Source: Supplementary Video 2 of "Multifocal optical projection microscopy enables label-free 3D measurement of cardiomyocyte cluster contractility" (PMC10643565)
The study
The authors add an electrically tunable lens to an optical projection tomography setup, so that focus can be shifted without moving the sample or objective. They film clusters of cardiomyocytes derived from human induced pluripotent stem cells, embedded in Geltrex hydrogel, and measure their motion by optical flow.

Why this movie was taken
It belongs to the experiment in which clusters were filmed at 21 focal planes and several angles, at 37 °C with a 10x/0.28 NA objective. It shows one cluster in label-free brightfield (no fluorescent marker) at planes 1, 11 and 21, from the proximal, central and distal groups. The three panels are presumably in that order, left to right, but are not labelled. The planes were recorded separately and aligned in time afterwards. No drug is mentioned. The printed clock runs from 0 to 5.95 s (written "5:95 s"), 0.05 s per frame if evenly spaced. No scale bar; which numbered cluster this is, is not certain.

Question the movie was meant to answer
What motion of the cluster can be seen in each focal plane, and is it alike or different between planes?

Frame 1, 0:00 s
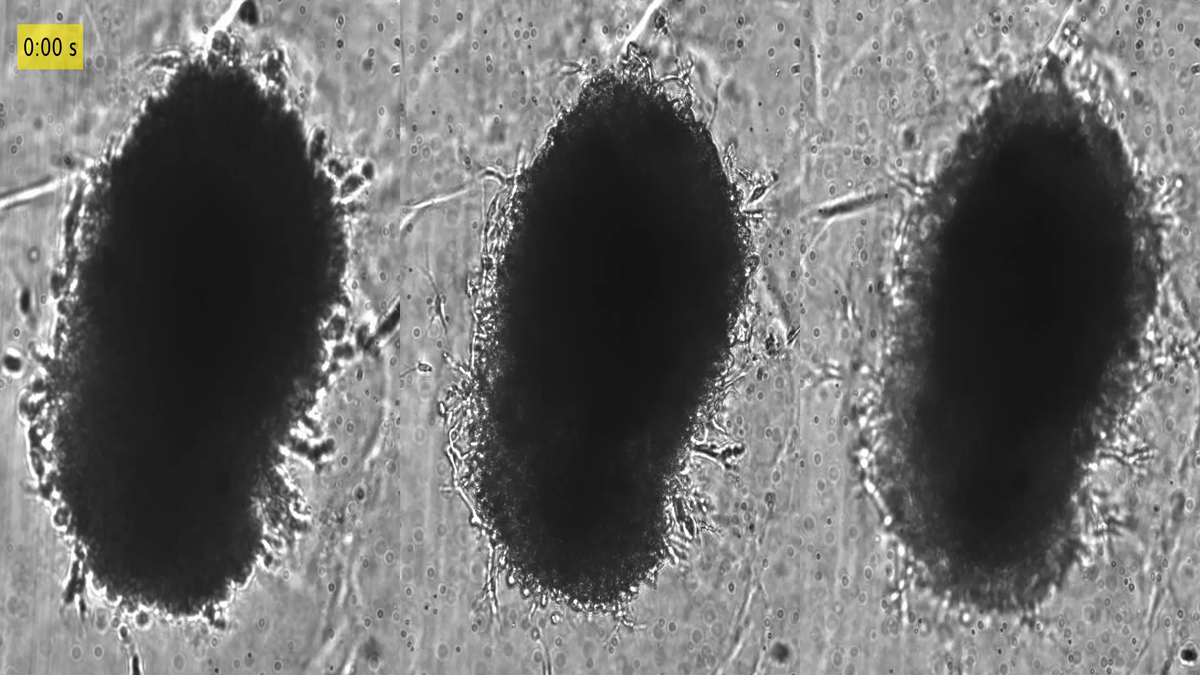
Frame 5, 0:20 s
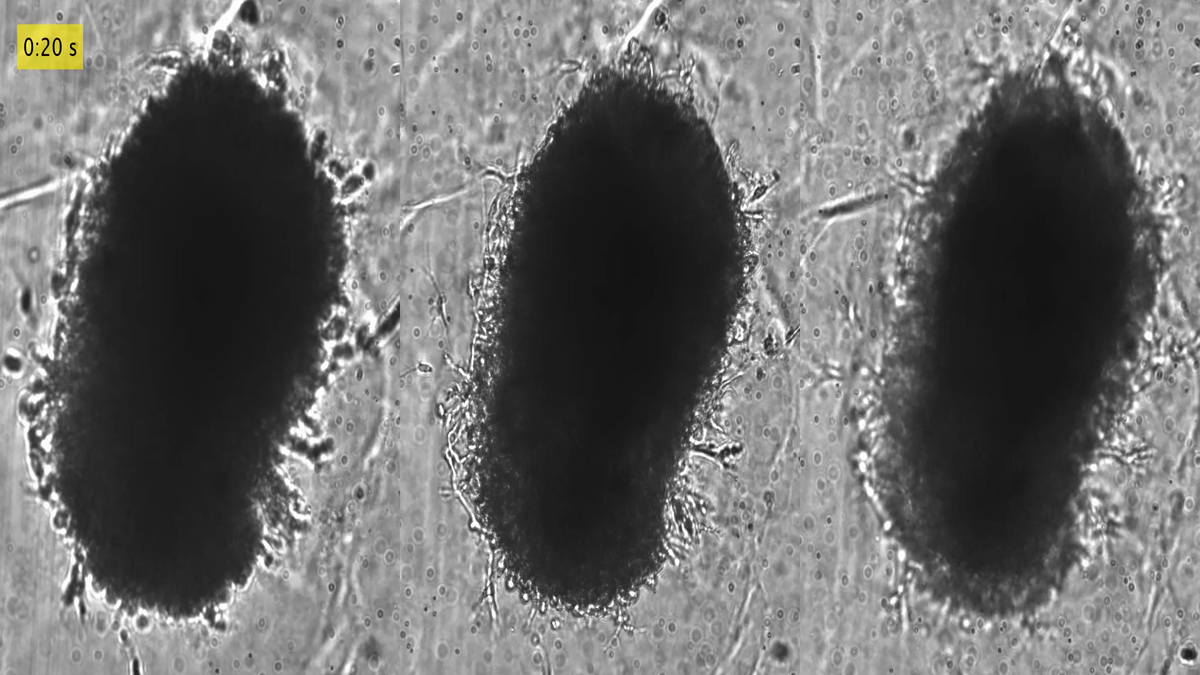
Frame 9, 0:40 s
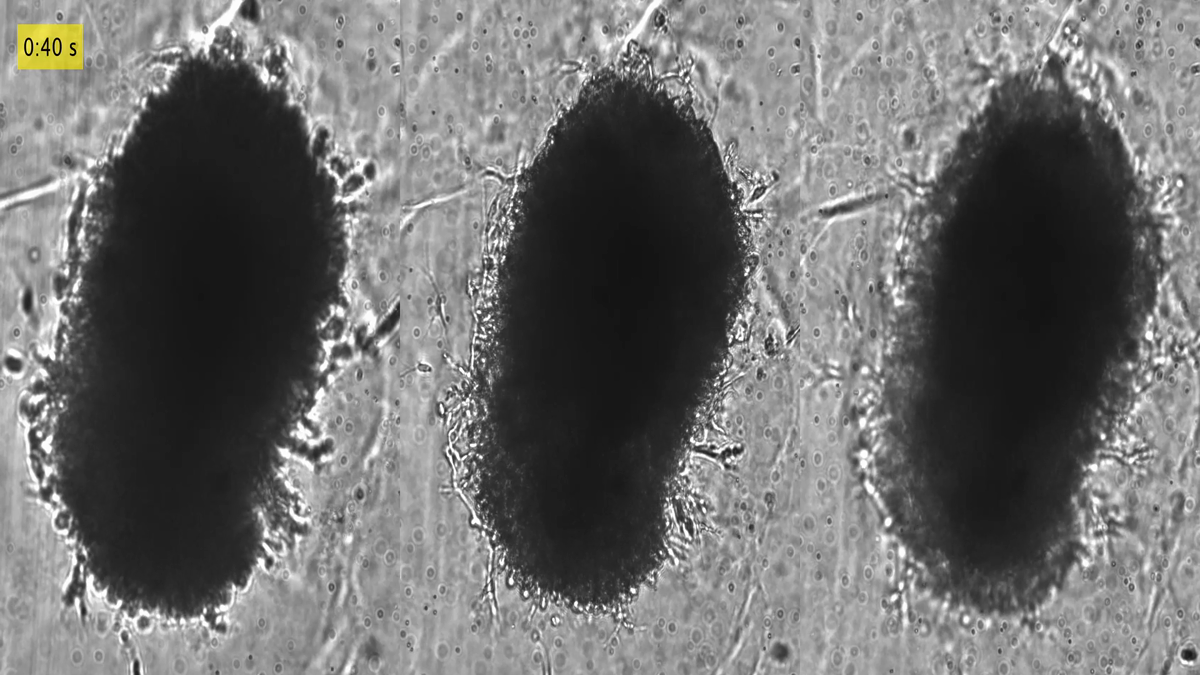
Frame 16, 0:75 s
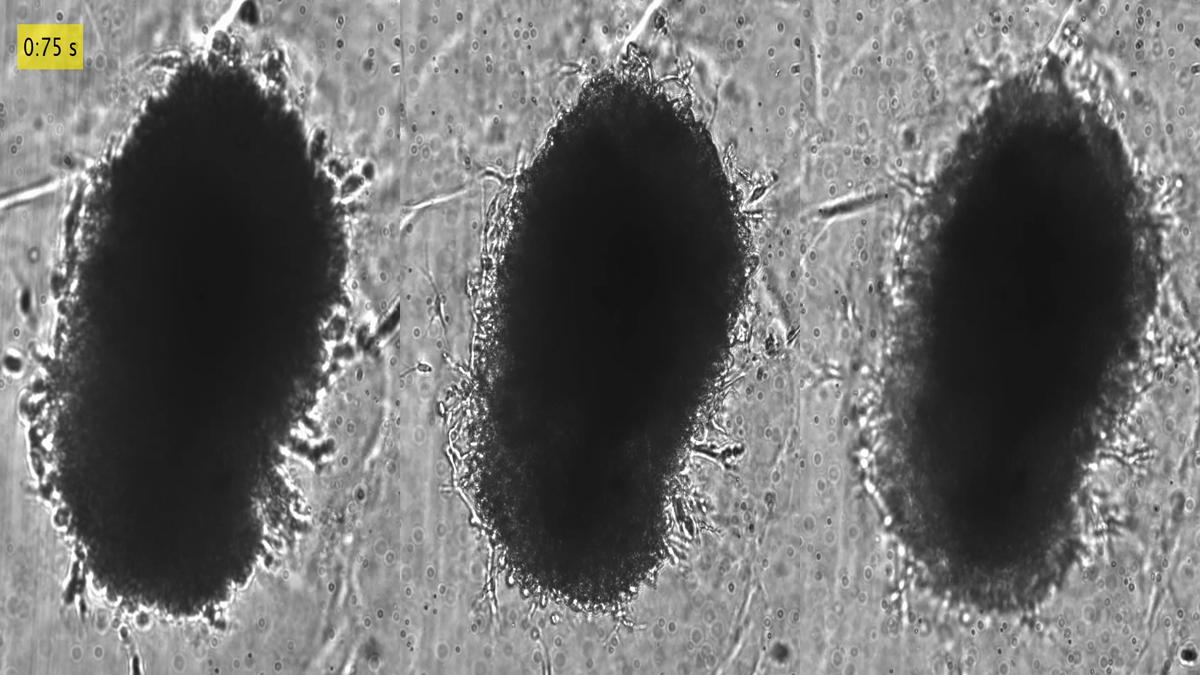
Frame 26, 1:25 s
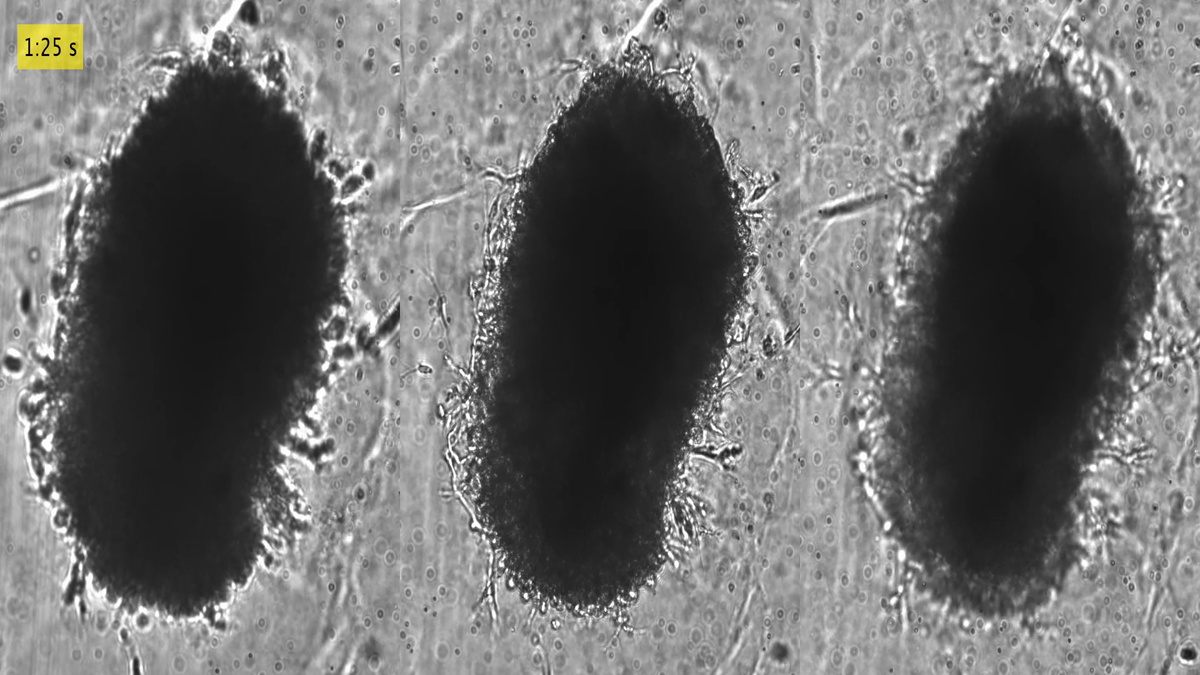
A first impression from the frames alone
Cluster lengthens as it contracts, and the strain looks near plane strain rather than an axisymmetric squeeze. In every beat the poles move outward while the waist draws in. The measured strokes in the notes are about +2–3% in length and −2–2.5% in waist width. Established mechanics: muscle nearly conserves volume, so a body squeezed evenly around its girth should narrow by only about half of its fractional lengthening. Here narrowing nearly equals lengthening, so the projected area is almost unchanged. If the waist represents the whole body, the unseen depth dimension would hardly change. Inference: shortening may be directed mainly across one transverse direction, or the gel may restrain the depth direction. This goes beyond the notes' explanation that cells around the girth squeeze tissue to the ends. Caveats: the waist may narrow more than the mean width, and a tilting body could mimic lengthening.

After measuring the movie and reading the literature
Heart-cell cluster squeezes its girth and lengthens
With each beat this one clump of human heart cells lengthens about 2.5% while its middle narrows, but a second movie from the side shows that the unseen depth narrows too, so the clump is squeezed from all sides seen and not in only one direction.

First, what went against the finding. Outline area is not constant: it rises in 32 of 32 separate beats of this cluster, by 1.5-1.9% in Video 2, and a dark-pixel count agrees. The waist does not speak for the whole body either: averaged over the length, width falls by about half the lengthening or less, again in 32 of 32 beats.

The motion itself is real. When this cluster beats it gets longer. In all three focal planes the poles move apart by 2.1-2.8% of the length while the waist draws in by 1.5-2.4%. Quiet frame pairs give at most 0.10%, and artificial stretches are recovered within about 0.15 points.

The deciding test already exists. Video 1 shows the same cluster at 0, 45 and 90 degrees about its vertical tube axis. From the side, the supposedly unchanged depth narrows at the waist by 2.1-2.3%, at least as much as in front, and its whole-body narrowing is larger than in front. Tilt is excluded: the pole-to-pole axis turns by 0.05 degrees or less. Elliptical sections from three angles give a volume change within 0.2%, by a chain that read an imposed 2.42% loss as 2.39%. Volume alone could not have refuted plane strain, which also conserves it; the side view does.

The simplest reading is a near constant-volume body squeezed around its middle, pushing tissue to the ends: ordinary muscle mechanics. A remnant of the first idea survives. The 45-degree waist narrows most, and rough principal transverse strains are unequal in four height bands, but never near zero in either direction, and their size depends on the band. The squeeze is therefore perhaps not even. Why the girth shortens is untested; nothing here shows fibres.

A second, rounder cluster (Video 4) lengthens along one axis by 0.5-0.75% and narrows across it by 0.26-0.33% in 12 of 12 beats, with area up 0.2-0.4%. It has one view, so its depth is unknown. Two clusters are too few for any general claim.

The paper reports displacement sizes and timing and says cross-plane motion was not considered. Fig. 3 and Supplementary Fig. S4 plot magnitudes only. The nearest outside work opened, on single heart cells, assumes constant volume rather than measuring it. What is left as new is modest: the signed shape change of one cluster, and the caution that its outline grows on contraction. A better test: more angles in all planes, with sarcomere staining.

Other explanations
1. Near plane strain, depth unchanged (first reader): about 3%. For: waist strain is near length strain in one view. Against: depth narrows at least as much; area rises in 32 of 32 beats.
2. Partial transverse anisotropy: about 50%, compatible with the best explanation. For: in four height bands the rough principal transverse strains are unequal (-1.9/-1.0, -2.7/-1.6, -2.7/-1.4, -1.8/-0.9%). Against: size depends on the band; 0 and 90 degrees are equal (-2.19, -2.18) in one band; rests on one 45-degree recording of a kidney-shaped body; neither value is near zero in any band.
3. Tilt mimicking lengthening: under 3%. Axis turns 0.05 degrees or less; 3D pole distance grows 2.6-2.8%.
4. Focus, segmentation or flow artefact: under 5%. Against: controls, three planes, threshold-only count. The dark interior has no texture, so only the outline is measured.
5. Gel restrains the depth: against, since the depth narrows; gel stress itself was not measured.

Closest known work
Nearest: PMC10643565 (source, opened): same cluster and movies, displacement magnitudes only. Left as new: the signed shape change (longer, narrower in three views, outline area up, volume about constant) in one cluster.
PMC3136939 (passages opened): single heart cells and mitochondria deform unequally along two short axes under an ASSUMED constant volume; same reasoning, but one cell that shortens, not a cluster that lengthens.
PMC8370973 (passages opened): area strain of beating areas on collagen gels, 2D only.
PMC11653608 (passages opened): engineered tissues whose built-in alignment gives directional or twisting contraction; not self-formed, no such lengthening in the passages read.
PMC7290967 (passages opened): microtissue contraction amplitude only.
PMC7487973, PMC4195266 (search abstracts only): muscle nearly incompressible, expands across shortening fibres.
Ten searches showed no paper measuring orthogonal strain or volume of a lengthening cardiac cluster; the search reaches titles and abstracts only.

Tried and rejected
Plane strain: rejected by the 90-degree view. Constant area: rejected by flow and threshold counts. Tilt: rejected. Noise or bias: rejected by synthetic warps and quiet pairs. Volume as a stand-alone test: dropped, because it cannot tell plane strain from axisymmetric squeeze. Against my own reading: the squeeze is not perfectly even (45 degrees narrows most); front-view area rise (+1.5 to +1.9%) exceeds the axisymmetric +1.25% while the side view (+1.2%) matches it; threshold-only area at 50 in the centre panel is an outlier (+3.1%). First time-course script returned nothing, rerun in checks.

